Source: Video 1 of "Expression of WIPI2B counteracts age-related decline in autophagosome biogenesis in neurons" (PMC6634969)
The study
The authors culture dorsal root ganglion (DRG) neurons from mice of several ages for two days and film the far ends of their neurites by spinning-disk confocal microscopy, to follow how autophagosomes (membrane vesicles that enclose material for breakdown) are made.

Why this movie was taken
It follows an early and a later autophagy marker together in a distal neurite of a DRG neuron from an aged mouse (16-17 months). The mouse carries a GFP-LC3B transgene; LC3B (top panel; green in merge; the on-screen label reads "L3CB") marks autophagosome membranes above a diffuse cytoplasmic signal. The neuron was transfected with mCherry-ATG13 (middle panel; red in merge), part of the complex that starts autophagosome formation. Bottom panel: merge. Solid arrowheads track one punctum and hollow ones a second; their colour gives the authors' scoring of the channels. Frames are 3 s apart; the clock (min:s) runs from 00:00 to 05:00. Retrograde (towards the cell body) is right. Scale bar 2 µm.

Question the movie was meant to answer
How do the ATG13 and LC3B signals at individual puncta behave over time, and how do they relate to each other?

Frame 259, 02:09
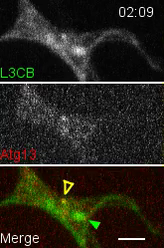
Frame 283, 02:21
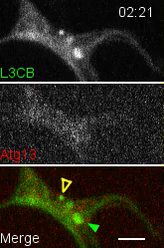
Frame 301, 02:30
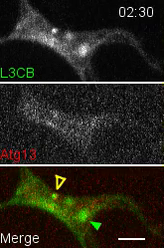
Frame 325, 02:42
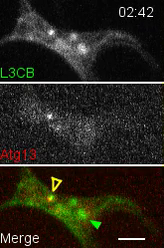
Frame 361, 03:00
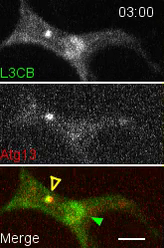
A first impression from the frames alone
ATG13 fades, then returns more strongly to a punctum that already carries LC3B, just as LC3B starts to enlarge. Frames: ATG13 cannot be separated from the pool at 02:18-02:21 while LC3B stays sharp. It is weak at 02:24-02:30, a clear spot at 02:33 and strongest of this interval at 02:42. The LC3B-bright area, small until 02:33, about doubles by 02:36-02:42. Known: initiation is usually drawn as one arrival and one departure of ATG13, although repeated arrivals are proposed for mitophagy (PMC8143212). Inference: a first, weak ATG13 round may seed a little LC3B, and a second round may license growth. LC3B-linked feedback could also recruit ATG13 back. Sharp LC3B argues against simple defocus, but ATG13 is noisy.

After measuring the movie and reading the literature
Autophagy starter protein briefly vanishes, then returns stronger
At one of three forming autophagosomes measured, the start-up protein ATG13 dropped to background for two images (3-6 seconds) while the membrane marker LC3B stayed sharp, then came back about twice as bright while LC3B grew; one noisy example cannot say why.

What is missing comes first. Only 1 of 3 productive ATG13/LC3B events measured shows the behaviour clearly, and the deciding tests (z-stacks, many events, a cargo marker, blocked lipidation) cannot be run on these files.

Autophagosomes in axon tips are thought to begin when the ATG13 complex settles on a site; LC3B then coats the growing membrane and ATG13 leaves. Here the question was whether ATG13 leaves one site and comes back.

At the second site in this movie it appears to. ATG13 averaged 89 units at 2:00-2:09, fell to -6 and 21 at 2:18 and 2:21 (noise about 17), was about 71 at 2:24-2:30, and peaked at 233 at 2:57. LC3B stayed bright and narrow, and overall ATG13 did not change. A single steady rise fits poorly, but with noise 1.6 times larger the p-value is only 0.026. If the measured spot may shift, 2:21 rises to 65, so total loss is firm in only one image.

LC3B gained its first signal while ATG13 faded, held level through the gap, and grew from 2:33, by about 1.4-1.8 times at 2:42. Later sizes are clipped by the display.

Repetition is weak. Site 1 in the same movie loses most of its ATG13 and regains some near LC3B growth, but the return is weaker than the first round, LC3B brightens first, and identity is uncertain. Video 5's productive event does not show it. A stalled punctum in Video 7 dips for two images with ATG9 also low, which suggests focus.

My best reading, at about 40%, is real thinning and rebuilding of ATG13 at this one punctum. Movement of an offset ATG13 patch out of focus is the main rival, at about 30%. Cause is untested. ATG13 level leads LC3B level, yet LC3B's growth rate leads ATG13, which goes against ATG13 licensing growth.

The source paper describes one transient ATG13 stay, and its stills skip the gap. Its averaged productive trace has a shallow, unremarked double hump within error. Figures 1, 2 and 5-9 and the full imaging Methods were not opened. The nearest paper, PMC6739445, already shows ATG13 arriving in waves at one target in mitophagy; PMC8143212 reports a single peak in nonselective autophagy. What remains new is one possible example in a neurite.

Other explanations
1. ATG13 sat on a slightly offset part of the structure and left the single focal plane as the dot moved about 3-5 px per frame (2:15-2:24). About 0.3. For: steady 1-2 px offset from LC3B; Video 7's two-frame dip comes with low ATG9, as defocus would give. Against: LC3B stayed sharp. Not testable without z-stacks.

2. Noise plus ordinary flicker of a weak punctum. About 0.2. For: p is only 0.026 with 1.6 times the noise; fixed-spot values jitter (45 at 2:03; 141, 87, 120, 67, 157 at 2:33-2:45); Video 5 single frames fall to z 1.4-1.8. Against: two adjacent lows flanked by weak frames; z later reaches 14.7.

3. The return is a neighbouring ATG13 body that merged. About 0.1. For: a second spot (69-96 units) lies 7-13 px away at 2:30-2:39. Against: ATG13 was back on the dot at 2:24-2:27, and other spots persist 10-14 px away at 2:42.

4. Bleaching, global dimming or repeated frames: excluded. LC3B saturation affects only late sizes.

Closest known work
Nearest: PMC6739445 (opened). In HEK293 mitophagy, ATG13 comes in waves of 30-60 s on one mitochondrial fragment while LC3 grows smoothly. Same: discontinuous ATG13 at one target. Differs: ivermectin-treated cells, waves start at different regions of a visible mitochondrion, no neurons.

PMC8143212 (opened): same group's model; repeated ATG13 in mitophagy, a single peak in nonselective autophagy.

PMC6634969 (source, opened): same movie, one transient ATG13 stay described.

Left as new: one possible example in an unstimulated neurite, cargo unknown, with LC3B level during the gap.

Abstracts only: PMC12637519, PMC13544240 (WIPI2/3 bind ATG13-ATG101 at membranes), PMC12013414 (Atg8 roles in phagophore expansion), PMC7337497 (PI3K-WIPI2 feedback on LC3 lipidation). None of these abstracts shows ATG13 returning.

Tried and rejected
The first integer-pixel tracker was off-centre at 2:15-2:18; positions were refitted. Its larger LC3B areas before the gap (15-34 px at 2:00-2:15, 2:12 aside at 23) are therefore unreliable. Bleaching, repeated frames and global dimming were rejected. A fixed peak at (69,33) in a check lies over the panel label and was ignored. Lag correlations were not used as proof: both signals trend, and level and growth rate point in opposite directions. The Video 2 tracker lost the punctum from about image 50, so it is no control. In Video 7 only 1 of 201 images fell below half its local median, so such dips are rare there, but it is a brighter stalled punctum.

